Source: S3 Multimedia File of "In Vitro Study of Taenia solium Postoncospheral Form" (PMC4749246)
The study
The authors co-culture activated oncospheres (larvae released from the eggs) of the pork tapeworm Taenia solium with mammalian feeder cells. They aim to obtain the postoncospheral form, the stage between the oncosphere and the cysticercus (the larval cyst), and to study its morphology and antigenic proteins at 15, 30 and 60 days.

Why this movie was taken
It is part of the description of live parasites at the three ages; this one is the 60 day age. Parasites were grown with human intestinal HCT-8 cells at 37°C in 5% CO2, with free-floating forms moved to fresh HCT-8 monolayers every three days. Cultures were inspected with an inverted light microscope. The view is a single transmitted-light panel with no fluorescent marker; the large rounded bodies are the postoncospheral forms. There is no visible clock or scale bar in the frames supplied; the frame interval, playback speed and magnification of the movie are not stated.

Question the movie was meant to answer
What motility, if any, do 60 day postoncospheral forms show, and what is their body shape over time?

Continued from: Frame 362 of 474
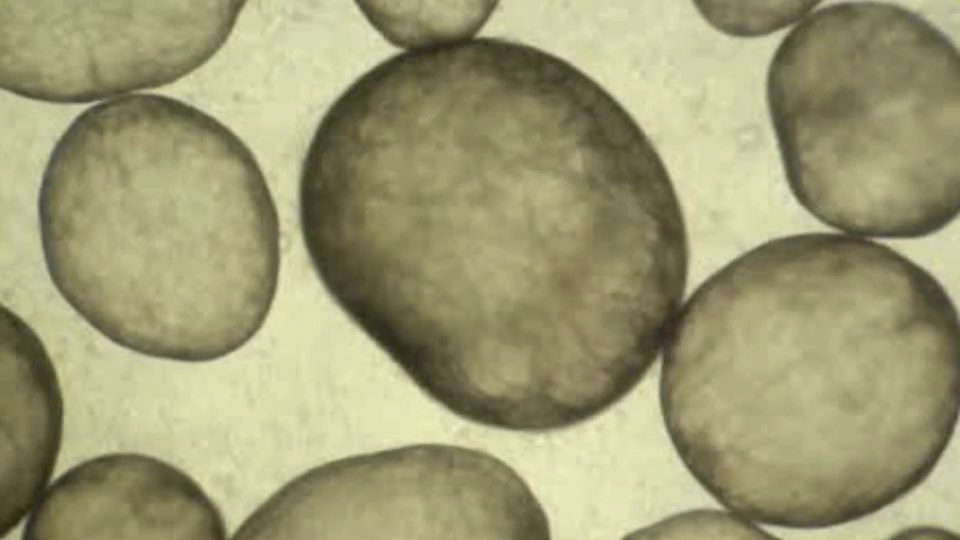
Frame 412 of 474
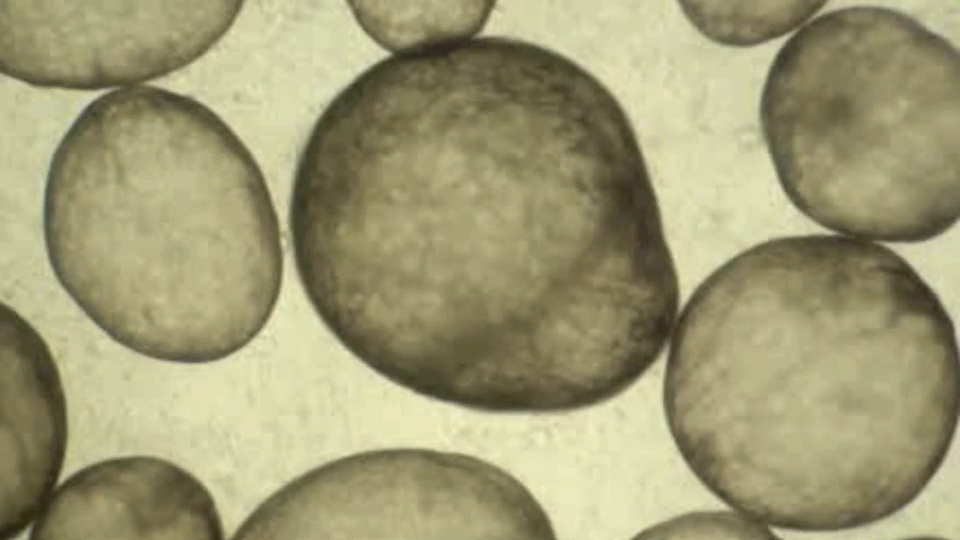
The contraction in the central larva now looks like a partial ring that moves over the body toward its lower end. On the flank facing the small larva opposite, the bent wall and its shading deepen, keep sliding toward the lower end, then round out behind. The opposite flank is drawn in while this is happening, not only afterwards: its flattening also slips downward, then sharpens into a dent just above the contact with the lower neighbour as the first flank recovers. A dark band crosses the body between the two sites, setting off a lobe at the lower end. Probably a belt of muscle is shortening and buckling the wall, squeezing fluid into the rounder main body. The dent faces open medium, so contact cannot explain it. My earliest picture of separate local contractions on opposite flanks was probably too simple, since one band can link them across a face.

The upper neighbour relaxes: its free flank rounds out and its band shrinks to a small dark patch. The small larva opposite becomes a smoother, narrower oval, while the lower neighbour stays round despite a darker, creased fold near its free shoulder, perhaps a local contraction.

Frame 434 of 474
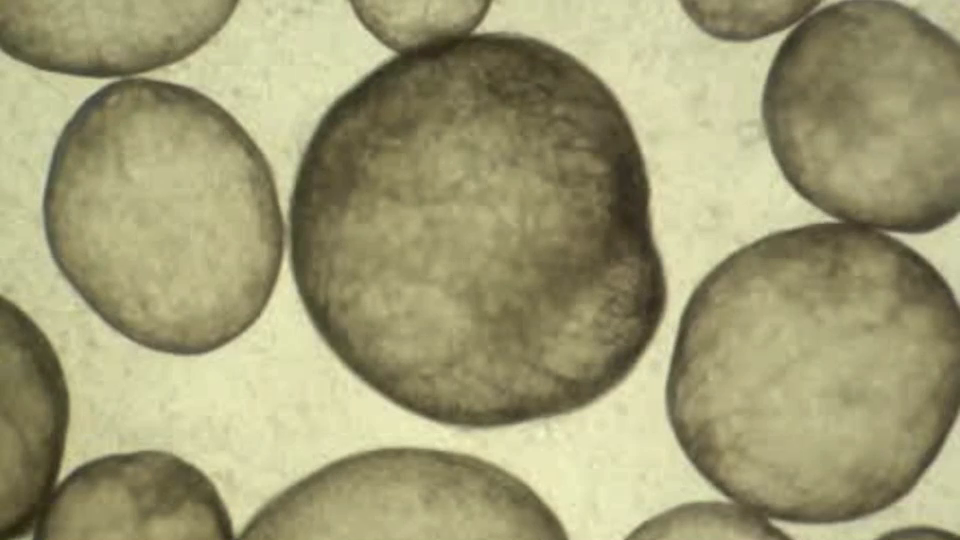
The central larva's contraction band continues toward the lobe at its lower end. On the side facing the small larva opposite, the lower flank fills out, while a slight flattening slips along the free lower margin toward the lower neighbour. On the other flank, the dent stays near the same level but deepens, and the wall just above it darkens as it buckles. The band therefore seems to pivot around the dent, with one end travelling and the other holding, rather than advancing as an even ring. The lobe shrinks and withdraws from the lower neighbour, opening a gap, probably because its fluid is squeezed into the expanding lower flank. The band's middle also becomes more diffuse, perhaps as muscle on that face relaxes or the fold spreads.

The upper neighbour's dark patch fades further, consistent with relaxation. The lower neighbour's shoulder fold softens too, but its free lower flank straightens again, so contraction there probably shifts rather than ends. The small larva opposite barely changes, so activity remains unsynchronised.

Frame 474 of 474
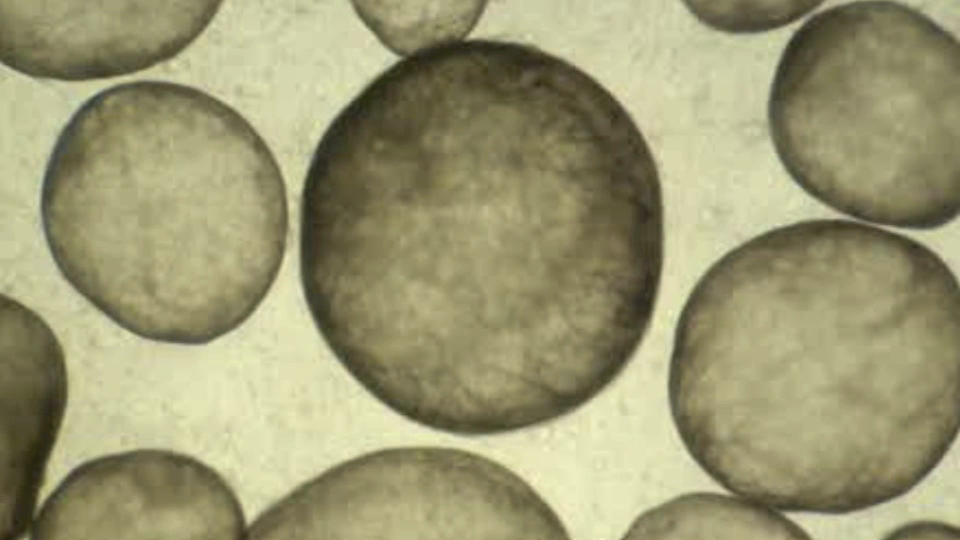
The central larva ends its contraction by relaxing in place. The dent facing the lower neighbour holds briefly, then fills steadily without moving farther along the wall. The shadow running inward from it fades, and the lower lobe merges back into a nearly round body. Muscle in the band probably lets go, so fluid pressure unbuckles the wall; its fine puckers soften but some remain. The wave therefore seems to die out here rather than complete a circuit. Yet the body is not fully at rest: the flank facing the small larva opposite straightens and its rim darkens, across a gap that stays open, perhaps the start of another contraction.

Other larvae stay active. The small larva opposite becomes shorter and broader, with a straighter lower outer flank and a blunt corner at its tip. The lower neighbour's flank facing the open gap flattens and dimples slightly, then partly recovers. A larva beyond the small one, partly out of view, narrows and bends inward along its free lower flank, while the one touching it loses a notch, its dark patch fades and it rounds out.

At 60 days, then, these bladders show slow, reversible, unsynchronised contractions, some spreading along the wall, and repeatedly return to a rounded shape. None shows clear self-propulsion.

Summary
Each 60-day postoncospheral form behaves as a fluid-filled bladder whose living wall slowly changes its shape. Muscle beneath the tegument probably shortens in patches or bands, buckling the wall and pushing cavity fluid into slacker regions; relaxation lets fluid pressure restore the rounded form. Times are frame numbers, since the frame interval is unknown and nearly a quarter of the frames repeat the one before.

The central larva began with a notch that disappeared by 43 while its opposite flank bent inward. From there a creased, darkened patch slid about 80° along the outline, over the lower end to the flank facing the lower neighbour (43–103), which then dented (121, deepest near 137). Contraction next stepped from the shoulder to the flank facing the small larva (121–165), and the body was round by 232. A third contraction spread from shoulder to flank and on toward the lower end (280–412), became a band drawing in both flanks (362–412), then faded in place (474).

Its neighbours worked on their own timing. The lower neighbour dented and recovered (60–121) and later flattened into an oval and rounded again (255–362). The upper one lost a long-lived pinch (280) and contracted again (337–362), and the small larva opposite narrowed, rounded and reshaped (200–280).

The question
The movie answers the question clearly in kind, but only partly in quantity. The 60-day forms are motile: their walls make slow, reversible contractions, including local dents (60–121), pinches (43–280) and, in the central larva, contractions that travel along the wall (43–103; 280–434). Their basic shape is a rounded to oval bladder, which becomes notched, flattened or egg-shaped and then recovers (1, 232, 474). No scolex is recognisable, as reported elsewhere for 60-day T. solium forms (PMC6435196). No larva clearly propels itself: the shared displacement matches that of the dish texture, and in the two larvae tracked the remaining shifts are under about a tenth of a body diameter. Speed, contraction rate and true size cannot be given without timing and scale, and one field cannot show what fraction of larvae moves or compare ages.

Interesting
1. In the central larva, contraction advanced the same way round the outline three times (43–103; 121–165; 280–434), twice from shoulder to adjacent flank. This could mean a preferred route set by muscle layout or a pacemaker-like site. I am fairly confident of the spread in the first and third, less so in the stepwise second, and not of a fixed route; a band tilted across the body could also give this outline. Peristaltic-like contractions are known in cysticerci of Taenia crassiceps (PMC11196405). Longer timed recordings, with phalloidin staining of muscle in the same larvae afterwards, would test it.

2. Touching larvae contracted without obvious synchrony; one dented as its neighbour relaxed (121). Rhythm may arise within each larva. Confidence is moderate, as weak coupling could be missed. Recording isolated and touching larvae, with and without neuromuscular blockers, would help.

3. Wall contraction may stir cavity fluid or refresh medium at the absorptive tegument, rather than serve locomotion. This is a guess, since no flow is visible. Tracer beads outside, dye injected into the cavity, and nutrient uptake before and after reversible paralysis would test it.

